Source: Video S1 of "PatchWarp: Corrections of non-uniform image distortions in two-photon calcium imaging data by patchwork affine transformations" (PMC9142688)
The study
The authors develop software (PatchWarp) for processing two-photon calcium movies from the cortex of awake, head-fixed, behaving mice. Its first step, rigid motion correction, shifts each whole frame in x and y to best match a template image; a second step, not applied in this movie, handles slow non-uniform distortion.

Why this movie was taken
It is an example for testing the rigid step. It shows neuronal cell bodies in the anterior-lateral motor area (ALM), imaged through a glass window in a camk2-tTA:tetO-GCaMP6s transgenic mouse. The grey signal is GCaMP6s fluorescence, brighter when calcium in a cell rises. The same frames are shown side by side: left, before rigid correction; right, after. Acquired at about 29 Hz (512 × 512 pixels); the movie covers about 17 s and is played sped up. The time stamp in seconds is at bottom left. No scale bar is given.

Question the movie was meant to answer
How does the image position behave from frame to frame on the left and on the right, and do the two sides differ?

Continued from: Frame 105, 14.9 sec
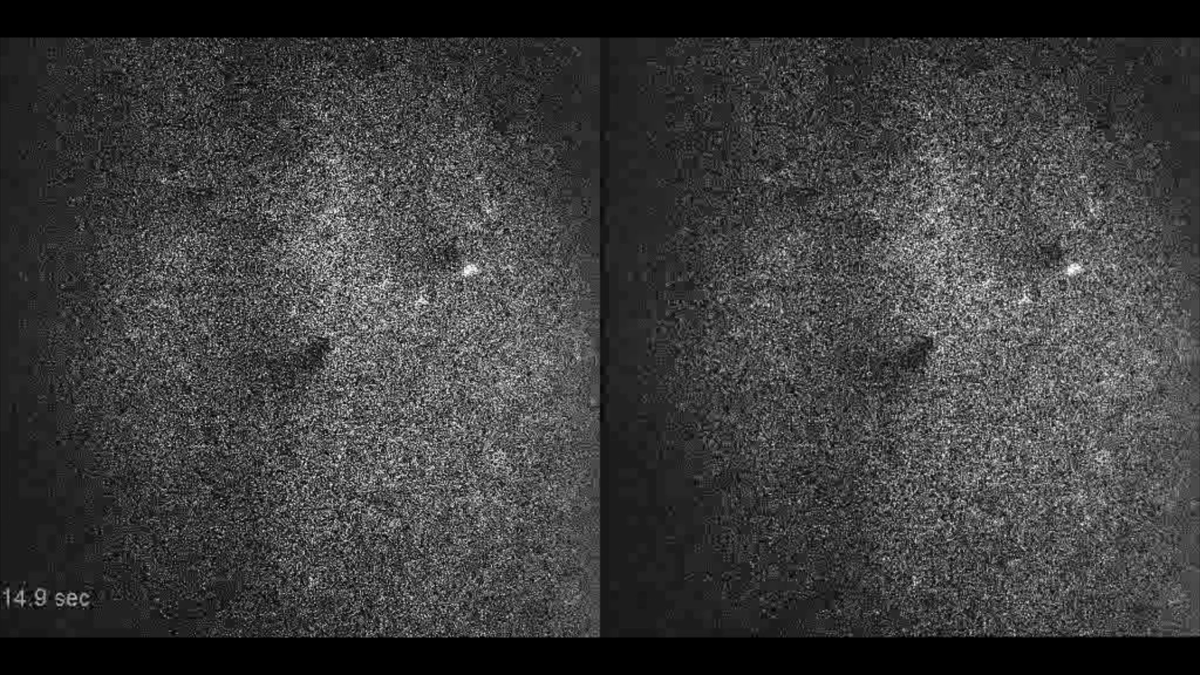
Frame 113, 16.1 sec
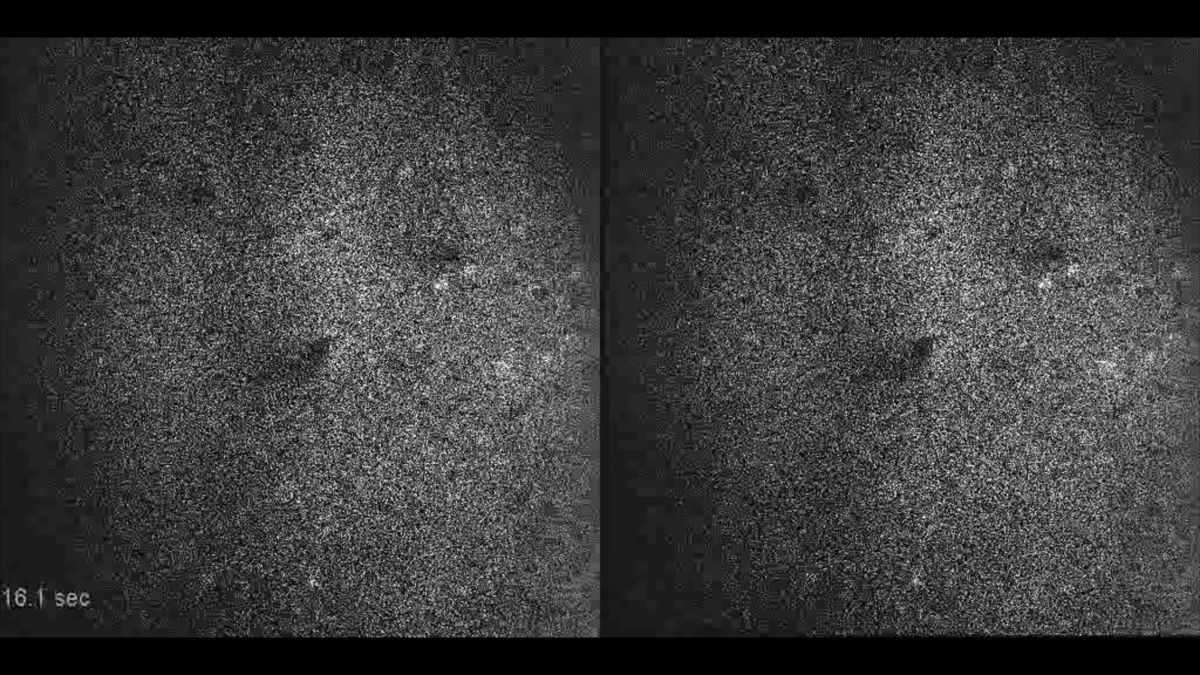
The ALM neuron beside the upper right dark patch is ending its spike burst. Its soma stays very bright to about 15.2 s, then dims evenly to roughly half by 16.1 s. A decline of about a second suits calcium clearance and GCaMP6s unbinding, which supports the earlier reading that its jump was activity.

Other neurons fire weakly meanwhile. A soma in the upper right lights at 15.1 s at the place of one that fired at 4.3 s, so the same neuron is probably active again. A dim soma emerges on the right from about 15.3 s, close to where the very bright cell of 6.3 s lay, and slowly fades, while the one that had lit in the lower right at 14.8 s also weakens. A soma near the bottom in the lower middle strengthens after 15.1 s and stays raised to 16.1 s. Another appears below the upper right patch at 16.1 s, where a cell had brightened at 2.3 and 3.2 s. Each rises and falls on its own, as separate calcium transients would.

The tissue is at rest, so rigid correction has little to remove, and both panels share these changes.

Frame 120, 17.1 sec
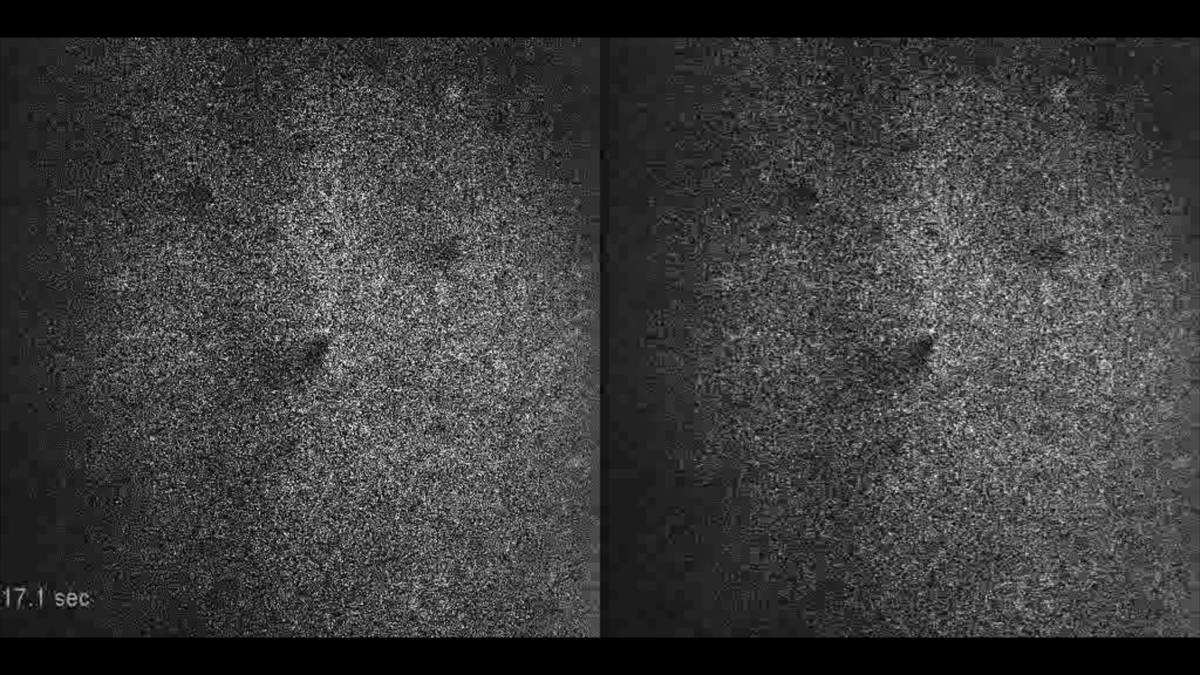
ALM ends the movie with only a few weak calcium transients, while the tissue jerks sideways once more. The soma on the right weakens to a trace by 16.8 s. The pair beside and below the upper right dark patch declines gradually through 17.1 s, with flicker from noisy frames on top. Calcium clearance explains both. A left soma appears by 16.7 s, stays bright to 17.0 s and is fainter in the last frame, which is too short a record to tell decay from noise. A dim soma above it on the left is also raised, and one near the top right emerges weakly at the end. Spike onset suits these arrivals.

On the left, all the somata move together by about a third of a soma's width at 16.7 to 16.8 s, partly return at 17.0 s and are displaced again at 17.1 s; on the right they hold place. Across the movie, rigid correction therefore removes brief, shared sideways jerks while leaving the neurons' calcium signals unchanged. The dark structures, probably vessels, have kept the same place and contrast since the start, so the plane has not changed noticeably.

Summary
In awake ALM, mainly excitatory neurons carry GCaMP6s, which brightens as spikes let calcium in and then fades. Only a few somata are bright at any moment, and the set keeps turning over. The turnover looks like calcium activity: well-isolated somata rise within a few tenths of a second and lose half their signal in a median of 1.0 s. A group present at 0.0 s faded at staggered times by about 3 s. Many cells lit up together at 4.0 to 4.5 s, others at 5.6 to 6.3 s, and several right-hand somata at 7.8 to 8.0 s. After about 11 s the field was quieter, with single strong transients at 12.8, 13.8 and 14.8 s. Structures without sensor (a small dark spot and probable vessels) flicker in single noisy frames but keep the same place and contrast when frames are combined, and the background texture matches equally well throughout. The focal plane therefore shows no noticeable change, although shifts of a micrometre or two cannot be excluded. Soma signals change relatively little with such shifts [PMC7318612].

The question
The movie answers this. On the left, the tissue sits still for seconds and then jerks sideways, always along the same oblique line, by a quarter to a third of a soma's width. Such jerks come at 0.1 to 0.3, 4.6 to 4.7, 5.5 to 6.3, 6.9 to 7.3, 11.5 to 11.8, 12.4 to 12.6 and 16.7 to 17.1 s. All four quarters of the field move by about the same amount, so the motion is close to rigid. On the right, the remaining scatter is about 2% of a soma's width in each direction, including measurement error, against about 4 and 8% on the left. The sides therefore differ clearly, though the correction is small. Calcium turnover is the same on both sides. Slow non-uniform distortion cannot be assessed over 17 s.

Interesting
1. About a dozen distant somata start to brighten within 0.6 s at 4.0 to 4.5 s, roughly four times the average rate. Shared input or a task event could align them. I am fairly sure of the clustering, unsure of the cause. Across the movie, onsets do not fall significantly more often during the jerks than expected by chance. Align many repeats to recorded licking and task events.

2. Several cells bright at 0.0 s fire again at 6.6 to 8.0 s in the same places (the lowest soma of the column, one below the upper right patch, one near the lower right corner and one near the right margin), while other early cells do not. A loosely recurring ensemble could cause this, or chance. I am fairly sure of identity, with low confidence in the ensemble. Test it in longer recordings with shuffled controls.

3. The tissue moves in discrete jerks along one line rather than drifting. Licking or a body movement could do this; pulse and breathing would be more regular. My confidence is moderate. Record licks, face and breathing with the imaging, and use a calcium-independent red marker with a z-stack to detect any small depth component.

